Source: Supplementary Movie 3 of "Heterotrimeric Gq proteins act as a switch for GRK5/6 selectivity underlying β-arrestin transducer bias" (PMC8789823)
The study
The authors use cultured human HEK293-derived cells to test how the G protein Gq and the receptor kinases GRK2/3 and GRK5/6 act together at the angiotensin II type-1 receptor (AT1R), with different ligands.

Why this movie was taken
To follow the proximity of AT1R, Gq and GRK6 in live HEK293A cells. Cyan is light from NanoBiT luciferase, whose two fragments are fused to Gαq and GRK6 and glow when close together. Yellow is mVenus on AT1R, lit by energy transfer (BRET) from that luciferase. Each row shows cyan, yellow and merged. In the frames seen, the left block is TRV027 (β-arrestin-biased ligand, 1 µM) and the right block is angiotensin II (1 µM) after the Gq inhibitor YM-254890 (YM, 1 µM); whether other conditions appear elsewhere in the file is unsure. Exposure 30 s, one image every 2 min for 20 min, ligand added between time points 2 and 3; played at 5 fps, and a later part is labelled Replay. Scale bar 10 µm.

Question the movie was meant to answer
Do the cyan and yellow signals change in level or distribution after ligand addition, and do they change together?

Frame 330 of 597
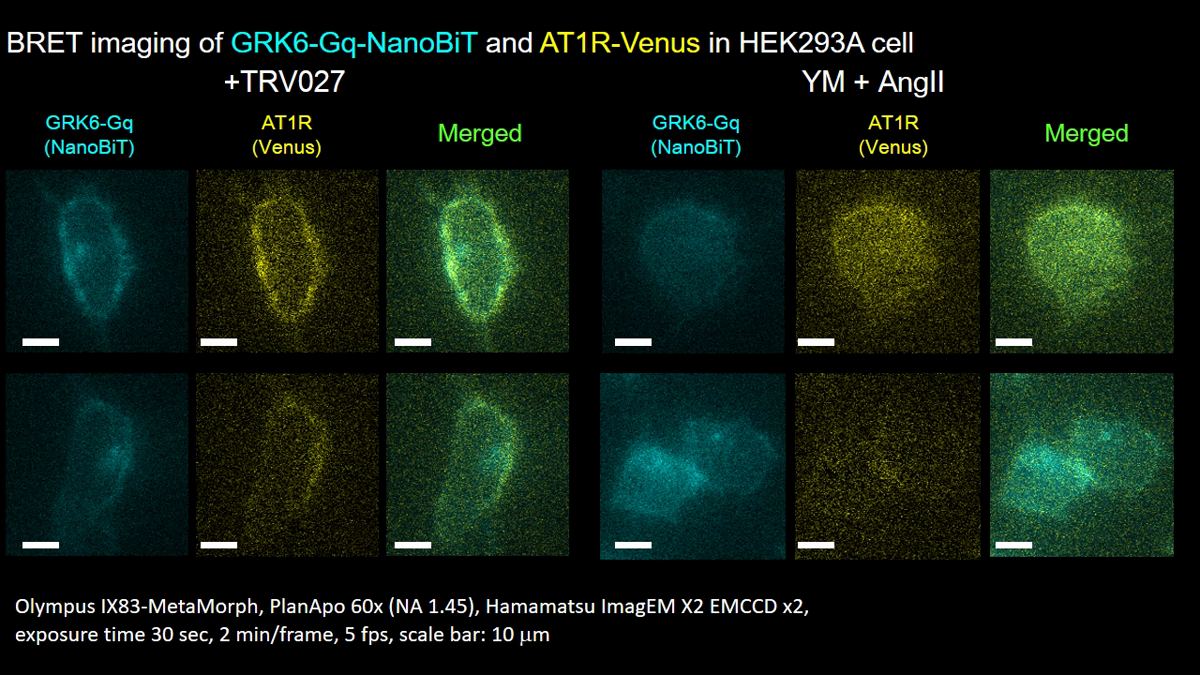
AT1R is a plasma-membrane receptor that, when bound by angiotensin II, normally makes Gαq swap GDP for GTP and drive phospholipase C. GRKs then phosphorylate the active receptor's tail, which recruits β-arrestin. GRK6 is lipid-anchored to membranes, so it can meet Gq and AT1R there. NanoBiT light reports Gαq close to GRK6, and Venus light additionally requires AT1R within roughly 10 nm of that pair. TRV027 engages AT1R with little Gq activation, while YM locks Gαq in its GDP-bound form (PMC10714435), so both conditions ask whether the three-way assembly changes without active Gq. The controls played earlier in the file. Vehicle cells kept both signals within about a fifth of their starting level. Cells given angiotensin II alone lost about a fifth of both signals in the first exposure after ligand and 35–40% by the end. None of these cells rounded up.

This exposure opens the new block, so it precedes ligand. The upper TRV027 cell holds GRK6–Gq and AT1R together along its surface, since both signals trace the rim. An inner NanoBiT patch with little matching Venus is probably GRK6–Gq on internal membranes lacking nearby receptor. The lower cell is similar but dimmer. In YM, the upper cell gives diffuse NanoBiT and Venus across its body, perhaps because focus lies on its membrane sheet. The lower pair has strong NanoBiT but only weak Venus, clearest near their contact, suggesting few receptors near the complex. Expression differs between cells, so each must be compared with itself.

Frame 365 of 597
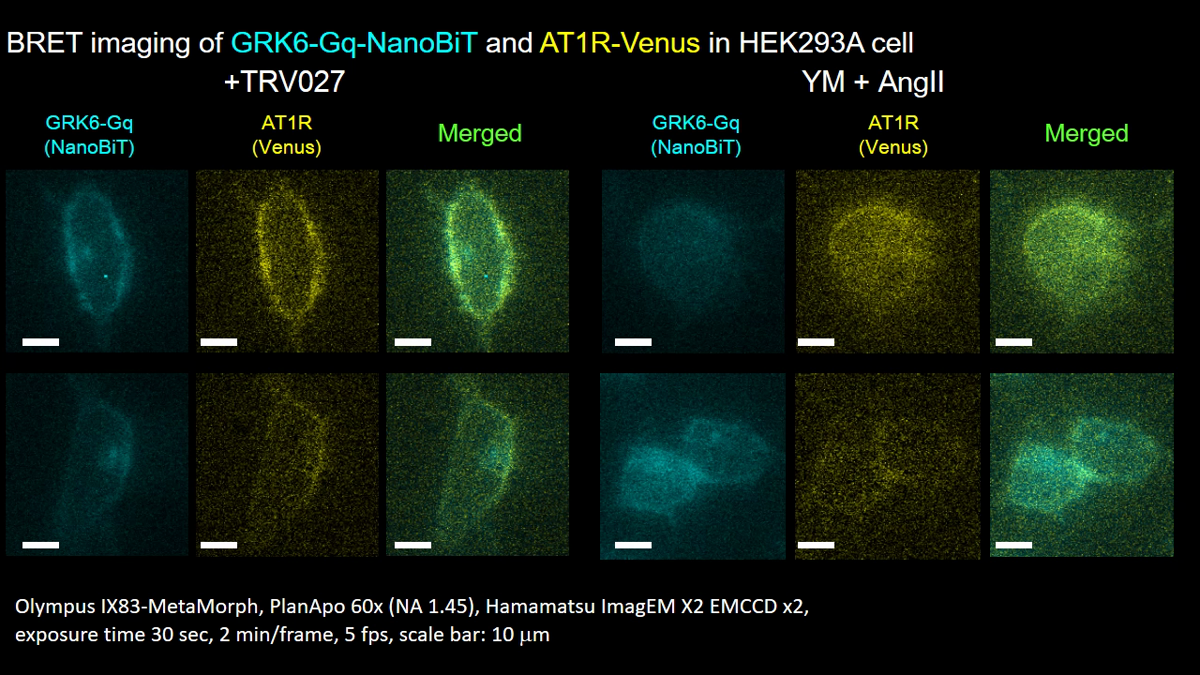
In the YM cells' first exposure after angiotensin II, AT1R light rises relative to GRK6–Gq light, most clearly in the lower pair. Time points 1 to 3 pass here, with ligand added before the third. The pair's total Venus was level across the two pre-ligand exposures and then rises about 15%, while its NanoBiT falls about 8%, so the ratio of the two climbs by roughly 30%. At the same step the vehicle cells' ratio rose by less than 10%. The extra Venus is strongest at the contact but also lies over both cells. Focus can sharpen borders, and they do sharpen, but it explains a changed ratio of whole-cell totals less well. AngII-occupied AT1R may be drawing near GRK6 and inactive Gq, although Venus here is faint and bleed-through or background could contribute. The upper YM cell's ratio rises only slightly, because NanoBiT dims while Venus holds. The pair's dimmer cell draws its edge in a little, and a thin strand appears below the brighter one.

With TRV027, the upper cell keeps its matching rim in both signals and its inner NanoBiT patch. The lower cell loses about a seventh of its NanoBiT with little loss of Venus. No Venus puncta appear inside, so there is no sign yet of these complexes being internalised. The lone NanoBiT speck appears only once and is probably detector noise.

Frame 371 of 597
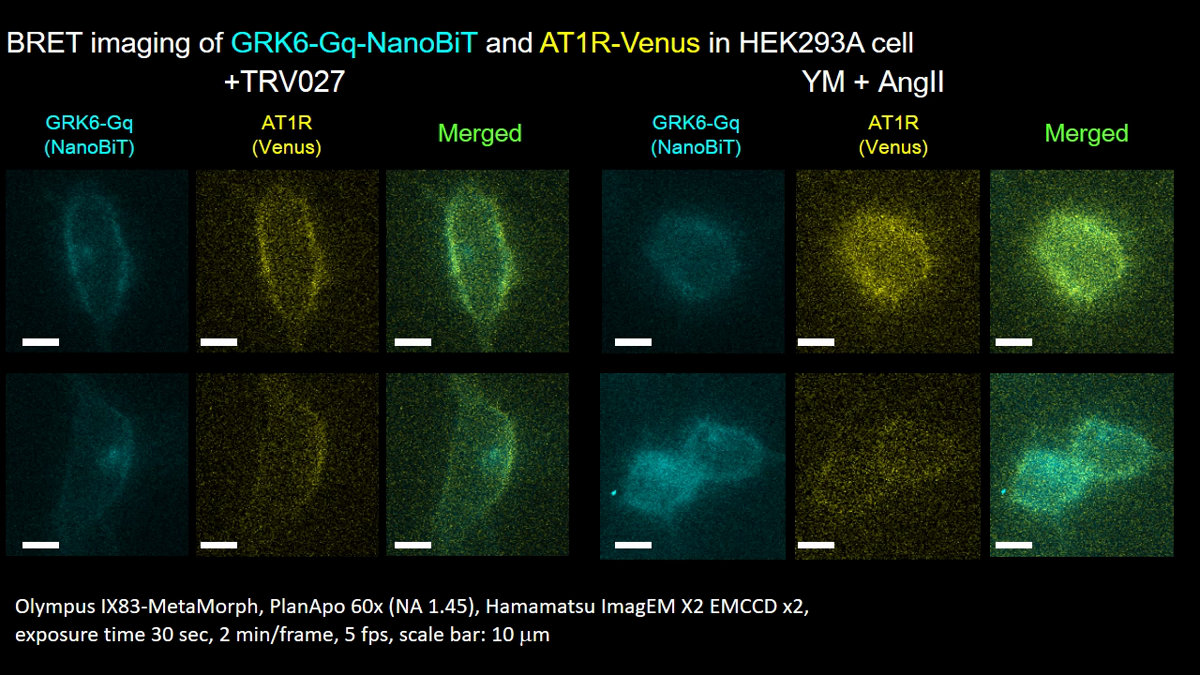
The upper YM-treated cell contracts, and AT1R stays with GRK6–Gq as it does. Its footprint falls by about a sixth in one 2-minute step, from roughly 28 to 26 µm across. Venus and NanoBiT totals both rise about 8–9%, so their ratio holds, and membrane packed into a smaller, thicker cell, or focus, explains the brightening more simply than new recruitment. YM blocks the Gq family but not G12/13, so angiotensin II could still drive Rho-dependent contraction. Cells given angiotensin II alone did not round, however, so that guess requires active Gq to restrain contraction normally, or YM itself to contribute.

The lower pair compacts too, by about a tenth. Its Venus loses the bright spot at the contact but spreads over both cells, and the total rises again, now about 30% above the pre-ligand level. NanoBiT rises with it in this step, so the gain in Venus relative to NanoBiT is kept.

With TRV027, the upper cell loses about a quarter of both signals in this single step, and its inner NanoBiT patch dims as well. Vehicle cells showed no such lasting loss and angiotensin II cells lost about a fifth, so substrate loss alone is a poor explanation. Gq and GRK6 separating, or a change of focal plane, could each do it. No Venus puncta suggest internalisation.

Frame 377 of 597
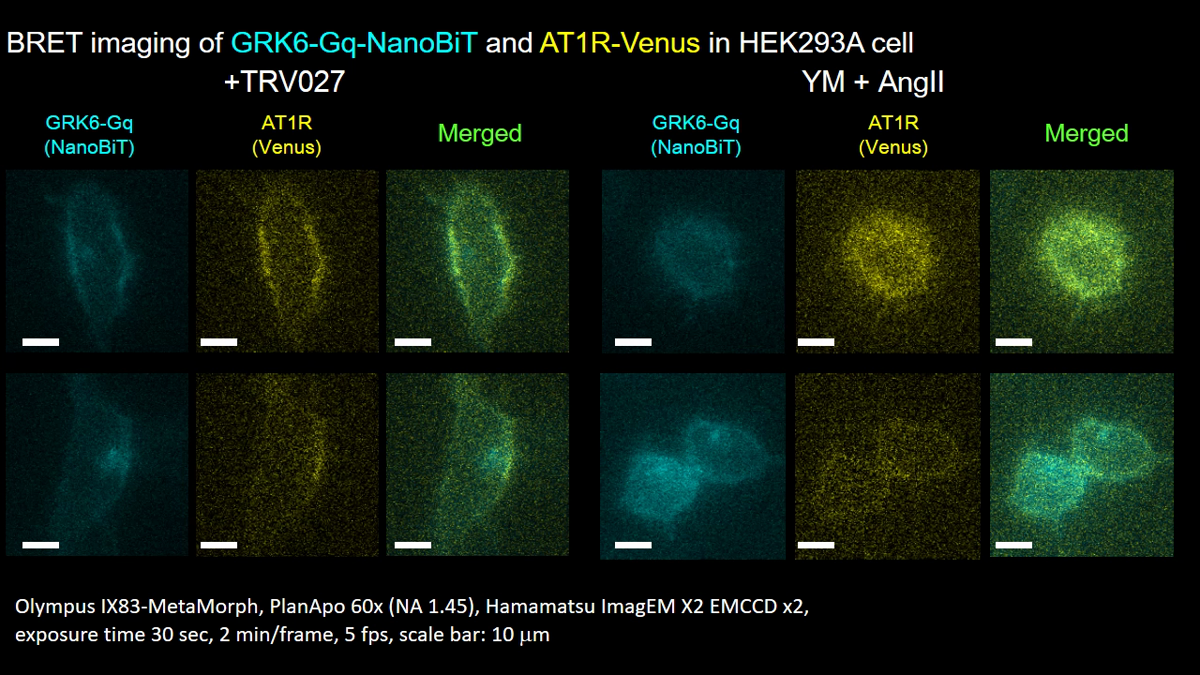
AT1R, Gq and GRK6 stay together at the cell surface while the YM-treated cells change shape, over one 2-minute time point. The upper YM cell shrinks slightly further, to about 25 µm across, and its Venus forms a broad ring around a dimmer centre. NanoBiT follows the same edge more weakly, so the view is probably now a section through a rounded cell.

In the lower YM pair, the brighter cell becomes more compact, the notch between the cells deepens and their shared border shortens, although they remain joined over roughly 10 µm. The neighbour gains a thin rim in both signals. The pair's Venus stays about a third above its pre-ligand total while NanoBiT is nearly unchanged, so this is no longer a one-exposure fluctuation. Contraction or weaker adhesion could be reshaping the pair, but the cause is unknown. The neighbour's inner NanoBiT spot has no clear Venus match, as expected for Gq–GRK6 without nearby receptor.

With TRV027, the upper cell stays at its new, dimmer level. Its Venus flanks brighten by about a tenth, but NanoBiT does not follow and neither returns to where it was, so a passing loss of focus does not account for the drop. No Venus puncta appear inside, so internalisation is still not evident.

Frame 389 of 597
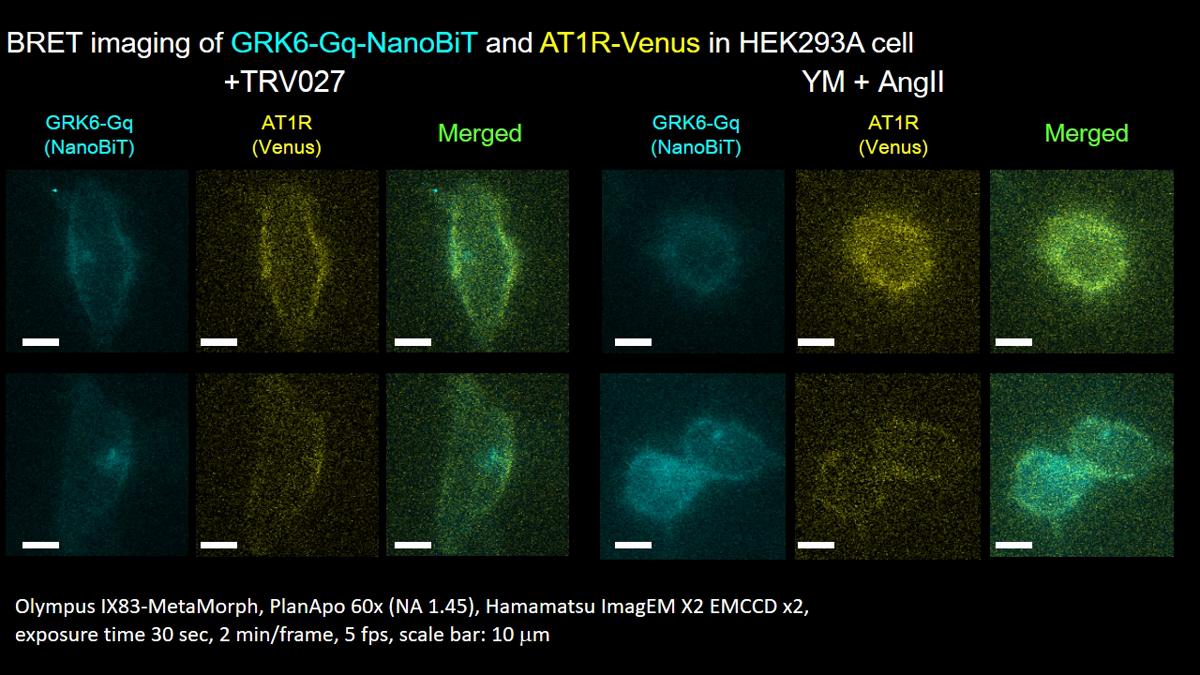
The YM-treated cells now nearly hold their size over two more time points. The upper cell shows a clearer hollow ring in both NanoBiT and Venus, which fits surface-membrane complexes seen in section. Both its totals fall by about a tenth together, so AT1R keeps the same relation to GRK6–Gq there. In the lower pair, the neighbour's Venus rim sharpens and then fades while its partner gains a faint outline, and that exchange is probably focus and low photon counts. The pair's total Venus nevertheless stays about a third above its pre-ligand level with NanoBiT close to its own, so the relative gain is sustained. The pair remains joined.

With TRV027, the upper cell's flanks change little and stay about a quarter dimmer than before in both signals. The inner NanoBiT patches persist without matching Venus, supporting a receptor-poor internal Gq–GRK6 pool.

Absent Venus puncta are limited evidence here: Venus needs nearby NanoBiT light, so receptors internalised without Gq–GRK6 would go dark. Their loss could contribute to the dimming, but nothing here shows it.

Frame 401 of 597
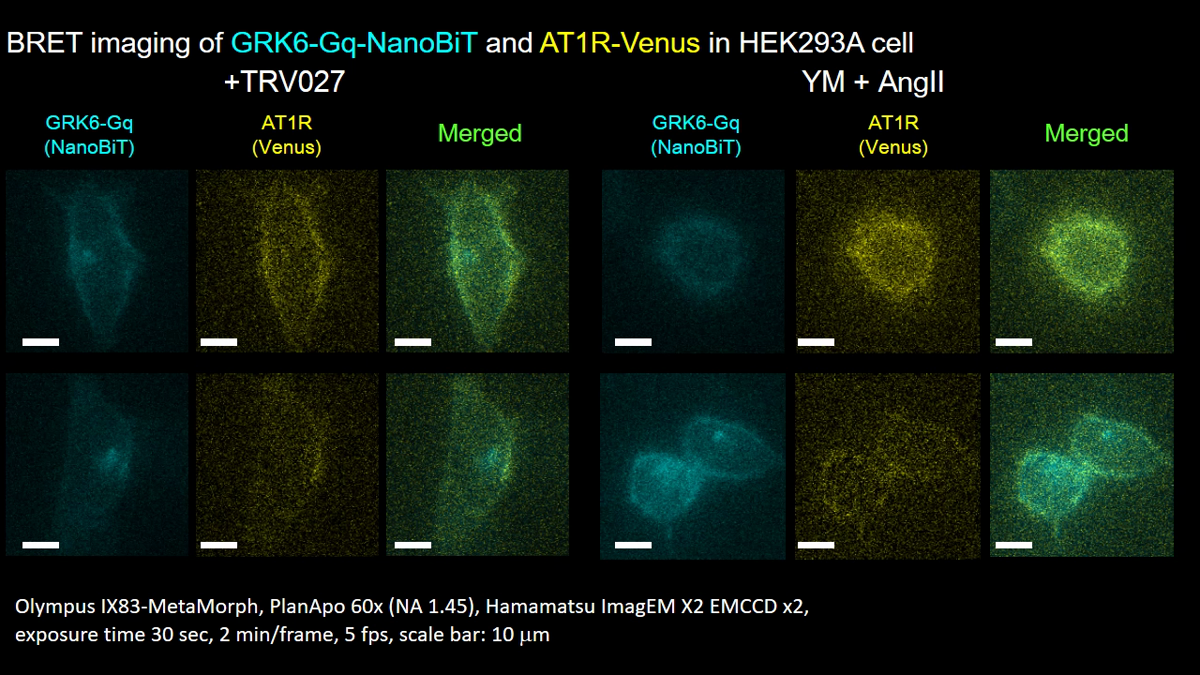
AT1R, Gq and GRK6 remain together at the cell surface for roughly another 4 minutes. The upper YM cell keeps its hollow ring in both signals but becomes more angular, with small corners, so its cortex is still reshaping and has not settled into a smooth sphere. In the lower YM pair, NanoBiT gathers into crisper rims and the brighter cell's faint Venus follows part of the same edge. A better-focused section explains this more simply than Gq–GRK6 moving to the surface. The pair's Venus eases slightly along with NanoBiT, so it remains about 40% higher relative to NanoBiT than before ligand. The cells stay in contact, and the neighbour's inner NanoBiT spot persists.

With TRV027, the upper cell's Venus weakens by about a tenth along its flanks while NanoBiT falls less. That could mean AT1R is leaving Gq–GRK6, for instance by arrestin-driven internalisation, which TRV027 promotes in other work. Venus is the noisier signal and the change is small, so it is only a hint. Both TRV027 cells retain their inner NanoBiT patches.

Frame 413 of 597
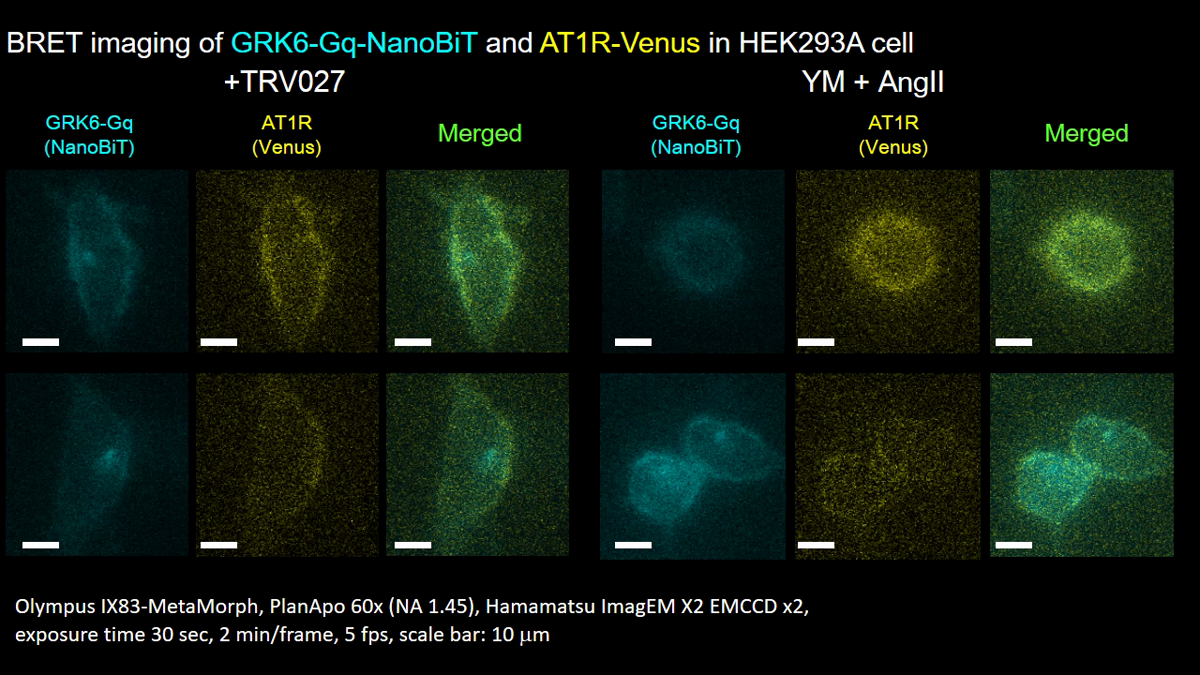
The upper YM cell's cortex evens out over roughly another 4 minutes, while AT1R, Gq and GRK6 stay associated at its surface. It keeps nearly the same size but loses most of its corners and becomes a nearly smooth ring in Venus, with a fainter NanoBiT ring. Both signals fall by about a tenth together, so there is no further gain of AT1R near GRK6–Gq. In the lower pair, the brighter cell becomes rounder in outline with little change in area, and its thin tail is fainter but still present. The neighbour stays a drawn-out oval, so not every cell ends as a sphere, and the two remain in contact. The pair's Venus is still about 40% higher relative to NanoBiT than before ligand. No vehicle or angiotensin II cell rounded over the same imaging, so imaging stress is an unlikely cause of the compaction here. G12/13–Rho contraction unmasked by YM, or YM itself, remain guesses.

With TRV027, the upper cell's flanks do not recover: Venus stays at its lowest level while NanoBiT is steady or slightly up. The hint that some AT1R is leaving Gq–GRK6 therefore stands, but the whole-cell ratio is close to its pre-ligand value, so it is weak. The lower cell's Venus edge fades and partly returns, and the receptor-poor inner NanoBiT patches persist.

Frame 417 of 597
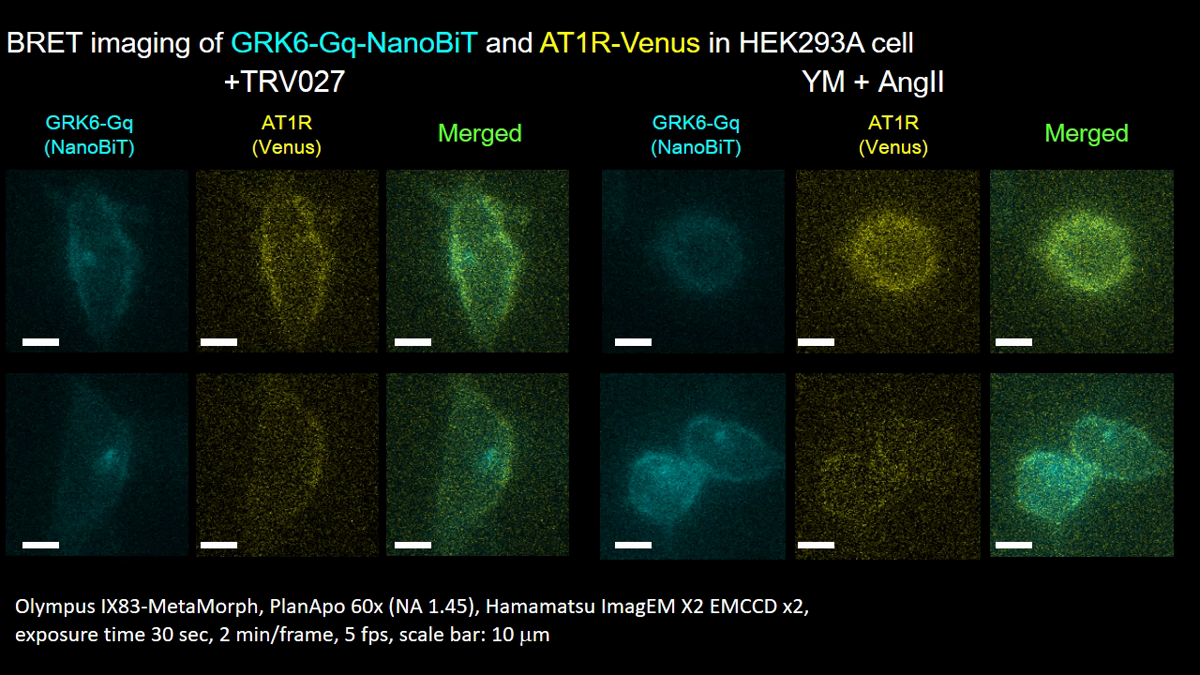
AT1R, Gq and GRK6 do not visibly change their arrangement here. The last time point is being held on screen, so this is not fresh evidence that the assembly is stable. Under YM, the lower pair keeps its contact, its NanoBiT rims and the neighbour's inner Gq–GRK6 spot, still without a clear Venus match. The slight differences in its NanoBiT panel do not show Gq and GRK6 moving closer or separating. The upper cell's ring and both TRV027 cells are also unchanged.

The brighter cell of the pair still has a faint trace of its tail, which may be a thin attachment to the dish that is only partly in focus.

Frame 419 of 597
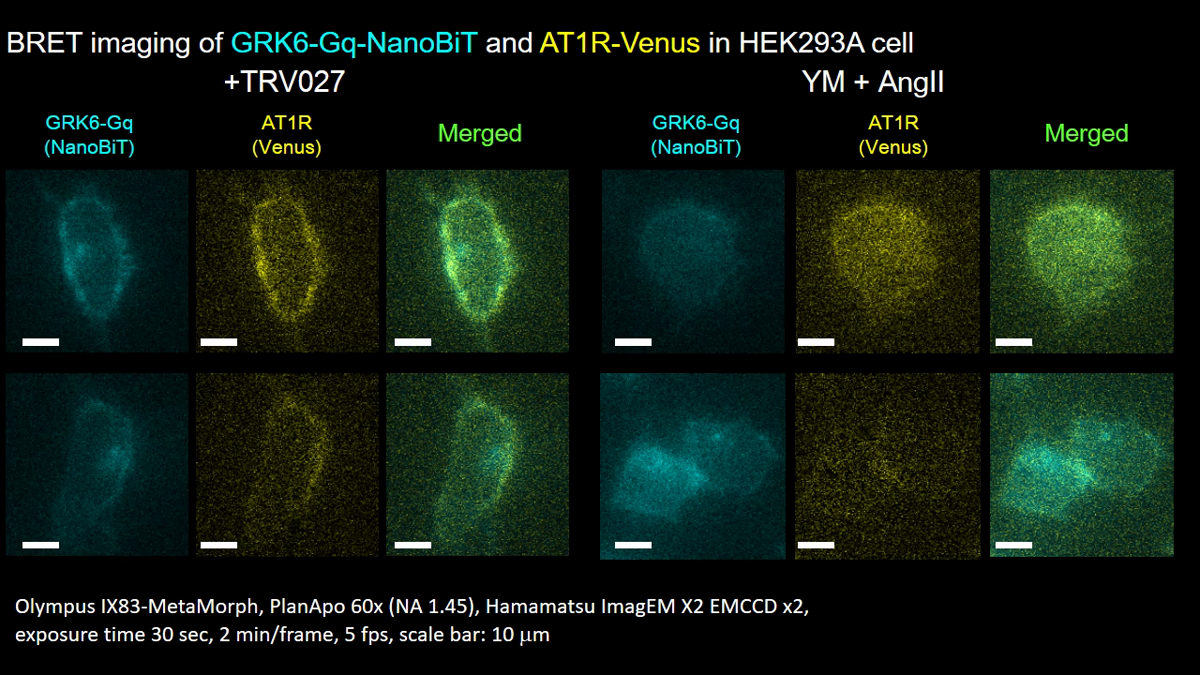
The cells have not re-spread: all four fields change at once to the shapes at the start of these notes, so the recording has looped back to time point 1, before ligand. The jump therefore compares late with early cells.

Over the sequence, the upper YM cell goes from a broad, ragged-edged sheet to a compact ring, and the lower pair from flatter cells with a long shared border to more compact ones still joined by a shorter one. The TRV027 cells do not round; the upper one lengthens and the lower one's outline opens out. Vehicle and angiotensin II cells did not round either, so imaging stress and angiotensin II alone are both weak explanations. Angiotensin II acting through G12/13–Rho while Gq is blocked, or an effect of YM itself, remain guesses.

The upper TRV027 cell's rim is about a quarter brighter early in both signals, so neither shows net recruitment there. Vehicle cells kept their light, which makes substrate loss less likely than separation of Gq and GRK6, focus or flattening. The lower YM pair is the opposite case for Venus: its total is about a sixth lower here than at the end, although its NanoBiT is higher. Its early Venus is concentrated at the contact, probably in close-packed membranes.

